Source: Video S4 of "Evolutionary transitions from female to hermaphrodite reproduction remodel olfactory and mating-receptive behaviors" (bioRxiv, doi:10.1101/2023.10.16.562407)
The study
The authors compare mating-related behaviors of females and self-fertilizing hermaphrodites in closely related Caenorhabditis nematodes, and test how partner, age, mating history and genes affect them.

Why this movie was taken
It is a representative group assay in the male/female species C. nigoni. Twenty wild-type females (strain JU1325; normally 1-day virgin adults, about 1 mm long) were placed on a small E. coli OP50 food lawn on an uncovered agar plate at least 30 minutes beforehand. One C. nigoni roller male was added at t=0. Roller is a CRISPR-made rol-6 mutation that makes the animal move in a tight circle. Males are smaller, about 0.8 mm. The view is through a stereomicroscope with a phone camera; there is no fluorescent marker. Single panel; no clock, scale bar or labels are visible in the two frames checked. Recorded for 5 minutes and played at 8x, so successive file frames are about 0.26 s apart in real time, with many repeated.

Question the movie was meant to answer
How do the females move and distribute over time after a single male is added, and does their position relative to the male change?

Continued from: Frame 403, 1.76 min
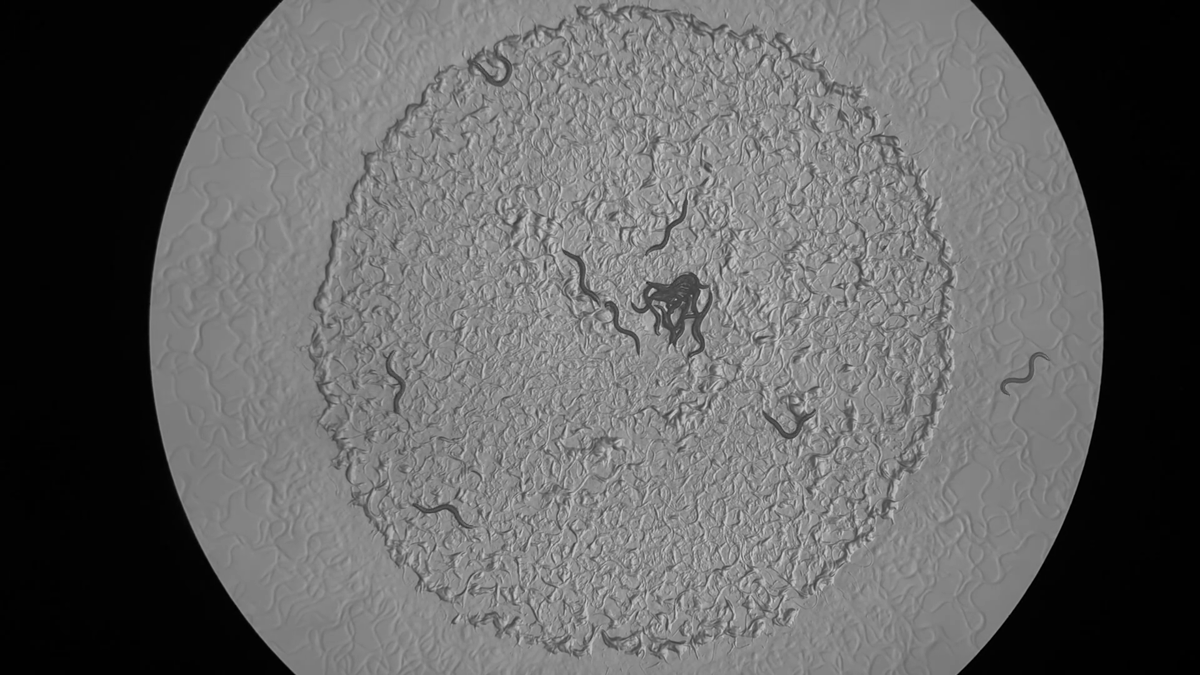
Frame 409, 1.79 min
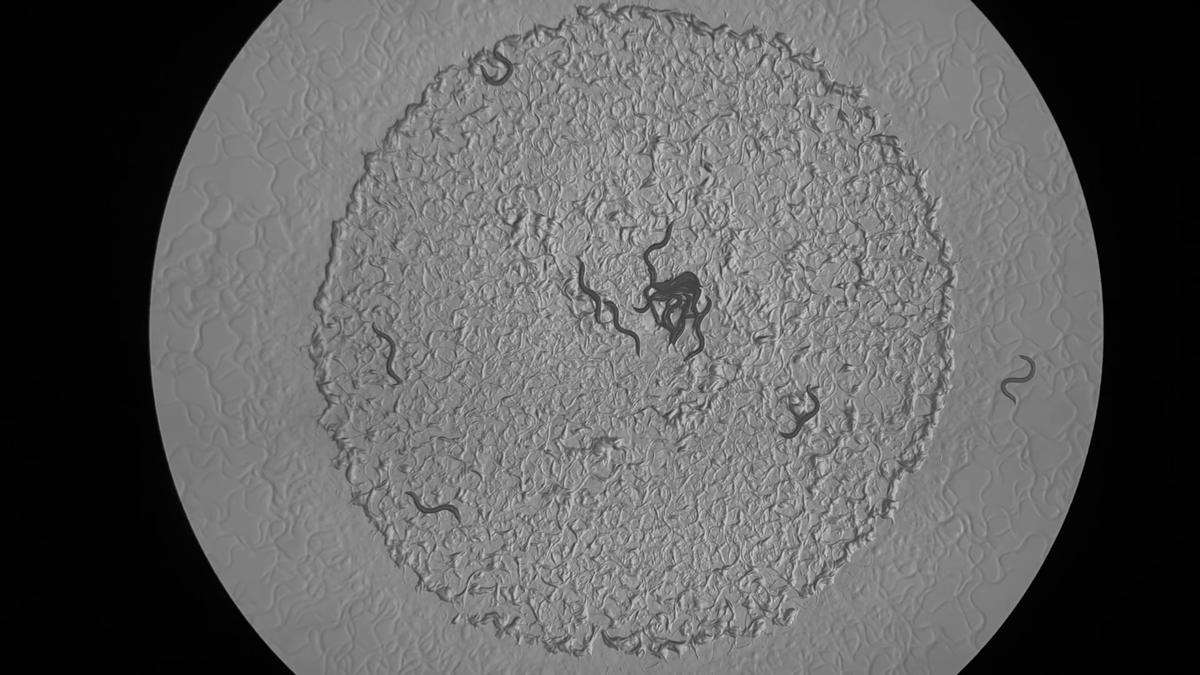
The knot gains another female from above. The one that had uncurled there runs straight down, bends her leading end around its upper flank, and makes contact within about two seconds. She was already heading that way, so this final curve fits local steering by a male cue or by touch, added to her earlier course. Nobody leaves. The occupants slide against one another, drawing in a projecting end while the upper bodies pack nearly parallel, and the knot stays put. With seven loose animals in view, it could hold up to fourteen.

The female coming from the far rim meets the rear of another lying beside the knot, then feeds past her, while that female hardly moves. This again suggests that female contact alone is a weak brake. Farther away, the lower-rim pair keeps following the margin without nearing or leaving the knot, and the females on the lawn's far side and off the food mainly deepen their bends, so recruitment still depends strongly on distance or on the state of each female.

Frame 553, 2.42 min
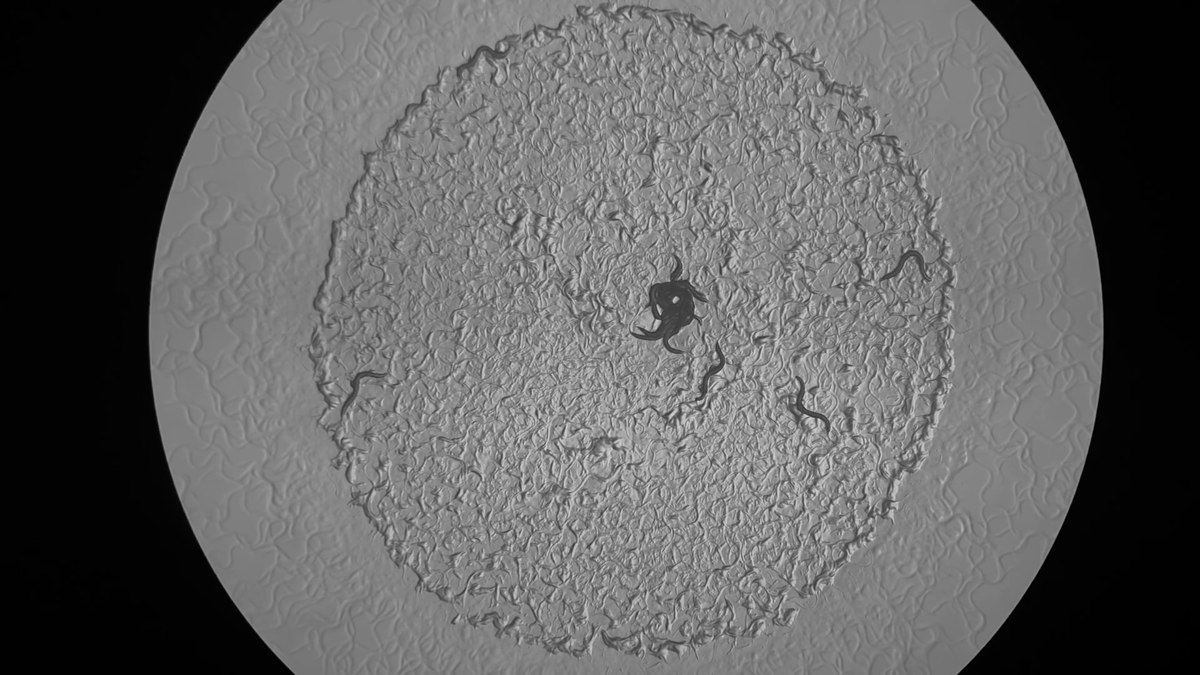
The knot keeps growing and compacts into a tight ball that could hold up to sixteen animals, since only five loose females remain in view. The two females beside it briefly tangle, then part. One feeds into its flank by about 2.00 min while the other swings above it, so female contact again holds them only briefly.

The strongest case for longer-range attraction is a female near the far rim. She first follows the border, then turns inward and crosses roughly four body lengths of lawn to the knot by about 2.21 min, probably biased by a male cue, although food-edge avoidance could have started her turn. One of these last two arrivals works in from above. The other skirts the flank, and is probably the female now just below.

Occupants that extended outward around 2.11–2.32 min are mostly drawn back, suggesting retention through continued local turning. The female off the food re-enters but stays near the rim, as three others remain apart, so the response is still not universal. The male and mating stay hidden.

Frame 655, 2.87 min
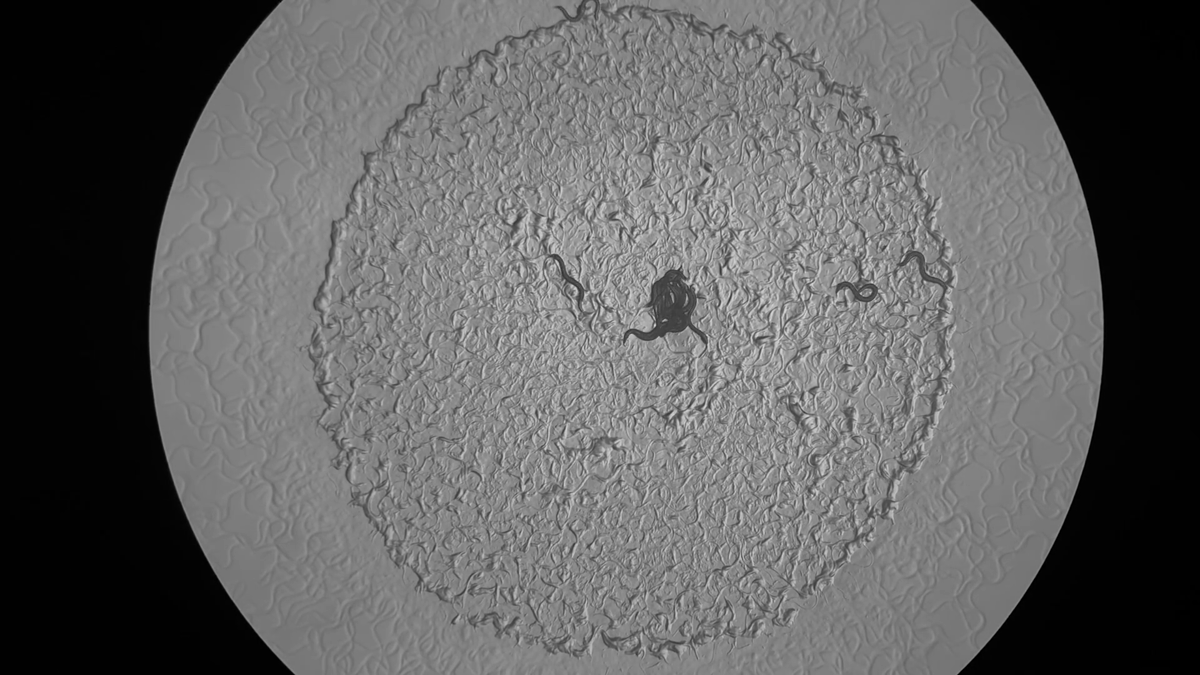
The knot recruits a female from the lawn's edge and now could hold up to seventeen animals, with only four loose females in view. From 2.42 min she leaves the rim and runs inward about four body lengths in under half a minute, passing below the knot before turning up into it by 2.87 min. Her nearly steady run followed by a late turn fits long-range drift toward a male cue corrected by a stronger local one, though a straight foraging run could have brought her close.

On the way she meets the female leaving the knot's underside; they brush near 2.64 min and apparently continue in opposite directions, so female contact again does not hold them. That second female circles the knot, drifts away, then comes partly back. Farther out, one female runs past the knot and coils tightly, another returns to the rim before bending inward, and one partly leaves the food.

The occupants draw in most projecting ends and pack more parallel, still at the same place. The male remains hidden, so his mating state is unknown.

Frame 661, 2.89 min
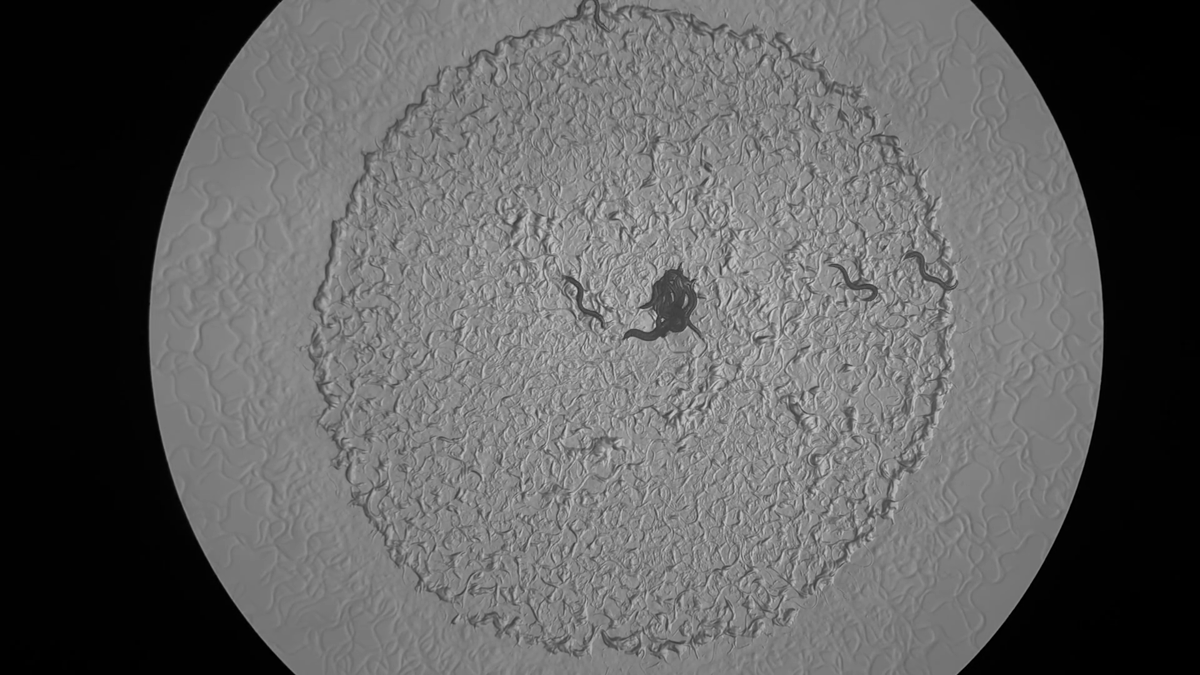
The knot holds its membership while the nearest loose female heads back toward it. In about a second, the female on its flank, probably the one that had circled and drifted away, runs roughly a third of a body length inward. Her leading end comes close to a body end projecting from the knot, though they do not touch. Her return fits a local male cue renewing her approach, but the run is too short to exclude roaming.

The tightly coiled female also opens out, sending her leading end back toward the knot's side of the lawn. This looks like the exit from an omega turn, which would reverse her earlier outward course and could be how a fading cue redirects her. Of the two females at the rim, one swings part of her body onto the lawn and the other edges outward.

Within the knot, one trailing end draws in as others poke out, so its occupants keep sliding while staying together. The male remains hidden.

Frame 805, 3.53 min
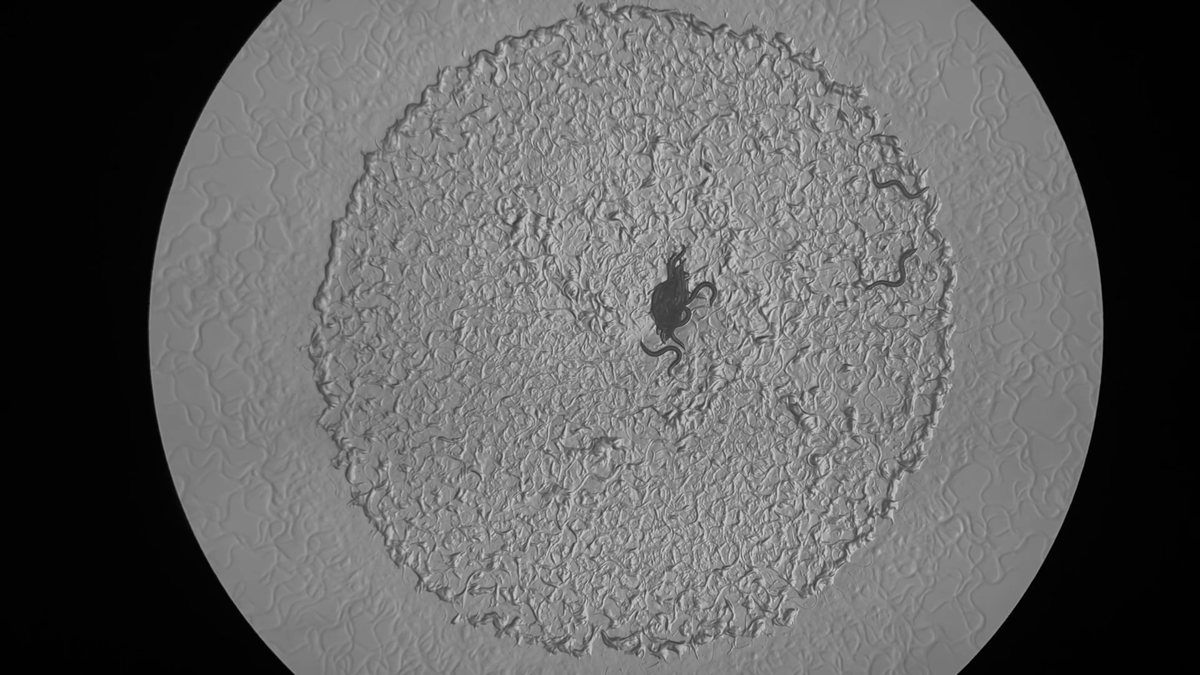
The knot gains two females and loses one, for a net gain. The female on its flank goes in within about seven seconds of the last note. The female that had opened from a tight coil then runs back and reaches the opposite side by 3.11 min, which supports my reading of an omega turn that reversed an outward course. This is how a male cue, if fading, could redirect a female that overshoots.

Retention stays incomplete: after bodies loop along the flanks, one female is free just below the knot by 3.42 min, yet she lingers within a fraction of a body length. Three loose females remain in view, so the knot could hold up to eighteen.

Attraction also fails at middle range. A female from the far rim runs inward to within about two body lengths, then veers off and reaches the border. Another leaves the food and probably re-enters. She may not sense the male, or not be responsive. The knot packs tighter and elongates in place; the male stays hidden.

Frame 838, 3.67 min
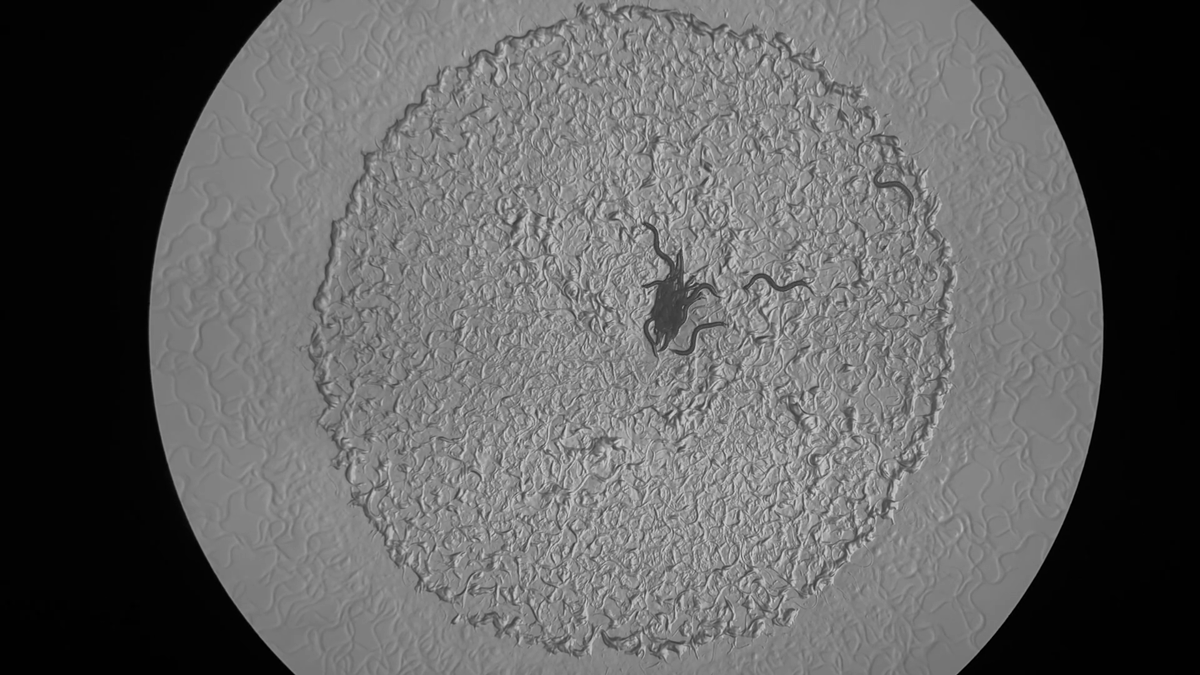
The knot stops growing for these few seconds and loosens around its edges, while a new female closes in from the rim. She turns inward and runs nearly straight for about one and a half body lengths in eight seconds, stopping short of the knot's projecting ends by roughly a third of a body length. Her course fits attraction toward the male from middle range, although she has yet to join. The female near the upper rim stays there, bending without approaching, so females still respond differently at the same moment.

The female beneath brushes along the knot's lower end, then turns up its flank, but her leading end finally swings outward. She is probably circling within a local cue rather than being firmly held by contact.

Among the occupants, one pushes most of her body out of the top but remains attached at the rear, while others splay their ends or loop outward. This could be probing or early departure. With three loose females still in view, there is no net loss; the male stays hidden.

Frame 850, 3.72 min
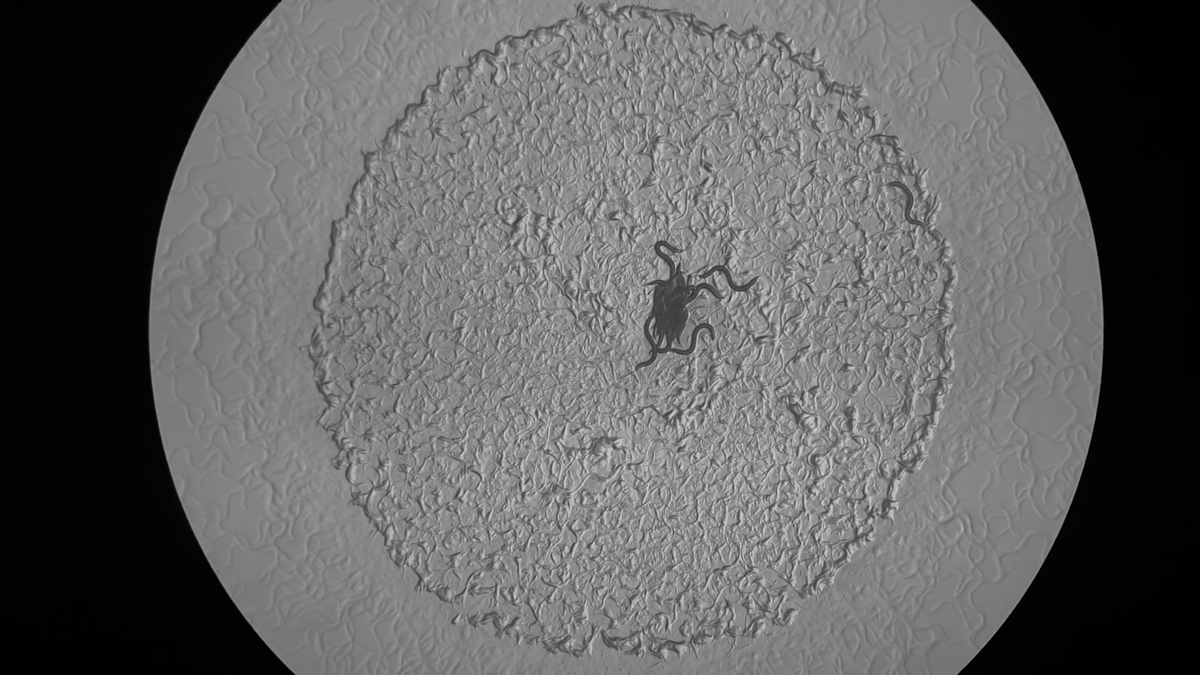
The knot keeps all its members for these few seconds, while females that overshoot its edge back up and turn. The female that had pushed out of the top backs up within about a second, drawing in a good part of her exposed length, then bends her outer end into a deepening hook that points along the knot rather than into it, so it is not yet clear that she will stay. The female below does much the same, sliding backward until her rear touches the knot's lower end, then curling her front, although that bend points outward. Reversal followed by sharp turns is a standard *C. elegans* chemotaxis sequence, the pirouette [PMC6249258]; here it is probably triggered when a male cue weakens, and it could hold females near him without adhesion.

The arriving female, meanwhile, covers most of the remaining gap and curves slightly to bring her leading end beside the projecting ends, almost touching.

Retention is not uniform: one occupant looping the lower flank keeps sliding outward, still attached. The rim female moves along and toward the border, ignoring the cluster. The male remains hidden.

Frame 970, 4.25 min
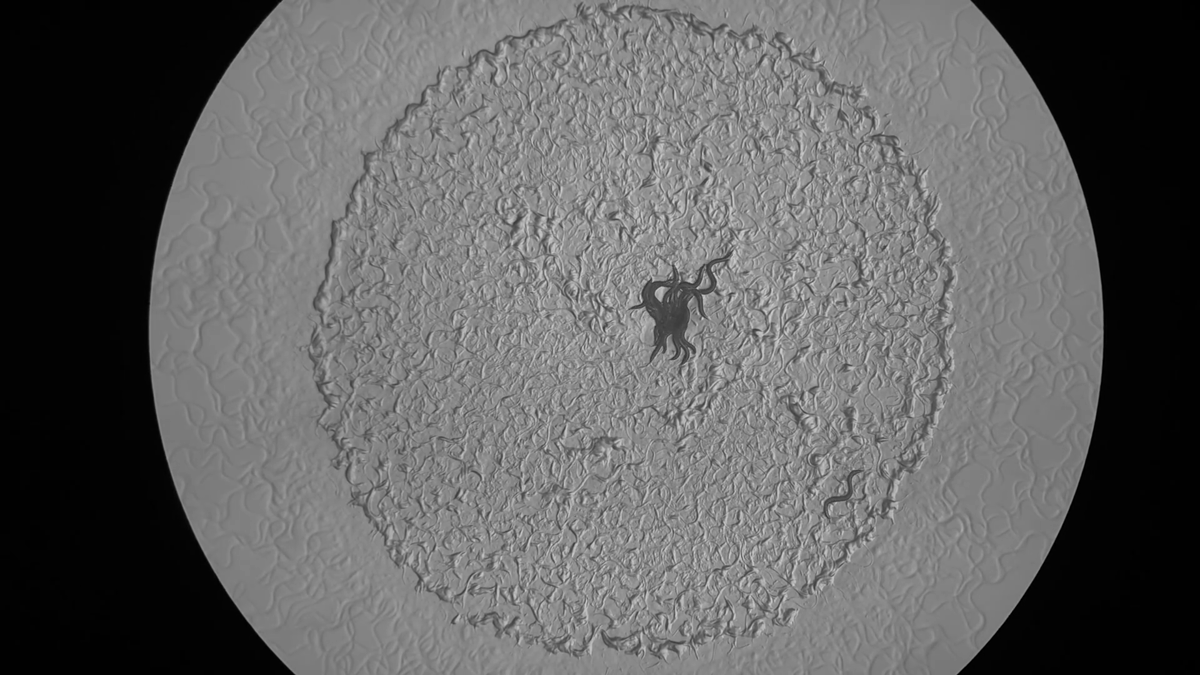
The knot now holds nearly every animal: only one loose female remains in view, so it could contain up to twenty of the twenty-one if none are outside the field. The arriving female feeds in over the top and down the far flank by about 3.8 min, just as the female hooked out of the top pulls her rear free and runs off past her. The lower overshooter folds back along a flank, and the occupant that had been sliding outward is drawn in.

The female that left gives the clearest case of retention by turning. Free about half a body length off the side at 3.90 min, she curves round instead of dispersing and brings her leading end to the knot's lower edge near 4.0 min. She then overshoots below it, is clear of the other bodies by about 4.1 min, backs up, bends into a hairpin at about 4.18 min and is against the lower edge again by about 4.2 min. By 4.25 min she has apparently merged. Such repeated overshoot and return suggests a local cue around the hidden male extending beyond direct contact.

Occupants keep arching and splaying, and one stretches far out at the top while staying attached. The last loose female travels along the border past the knot, then shifts slightly inward without approaching it. She may be unresponsive or too distant to sense the male.

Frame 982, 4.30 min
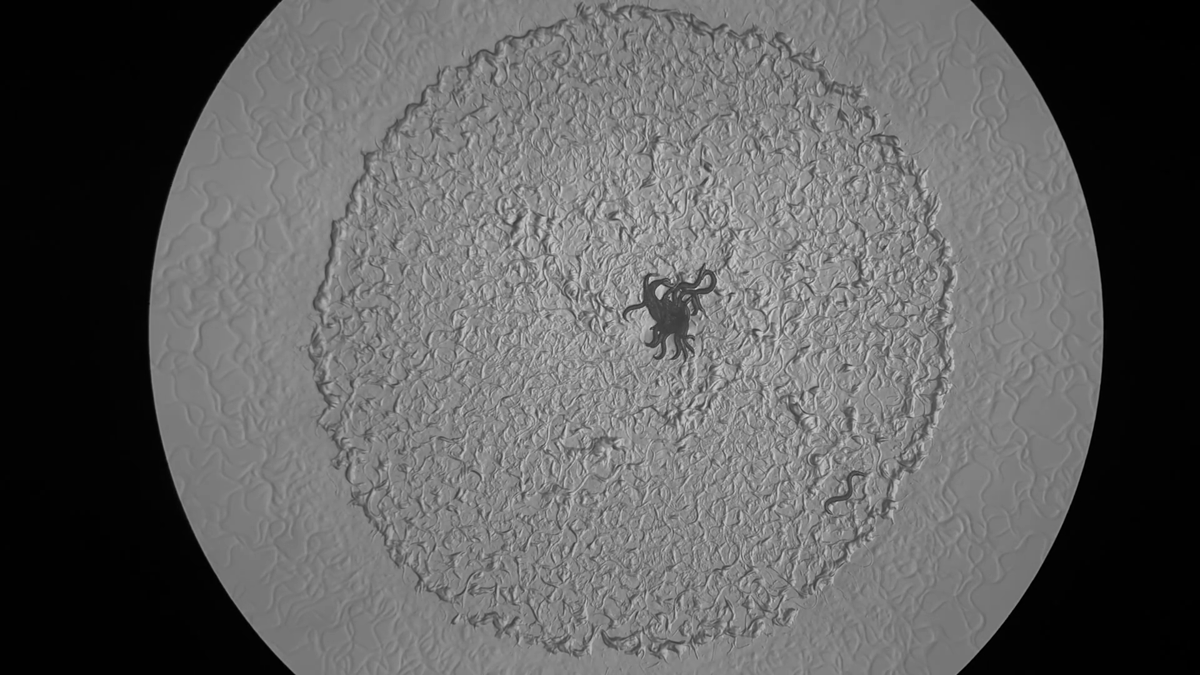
The knot keeps all its members, and the female stretched furthest from it turns back before she can leave. She first draws in part of her exposed length, then within about three seconds bends her outer end into a hairpin that points back toward the other bodies. This repeats the backing-and-turning seen in earlier overshooters, which supports retention by active reorientation, probably when a male cue weakens, although contact with the neighbour beside her could also have triggered the bend.

Other occupants adjust the same way: ends projecting from the top, right flank and lower left shorten or curl inward, while one on the left reaches slightly further out. The females are therefore still moving and probing, not immobilized by crowding.

The last loose female merely flexes near the rim with little net travel, so the male's pull, if she senses it, is not drawing her now. He remains hidden, and so does any mating.

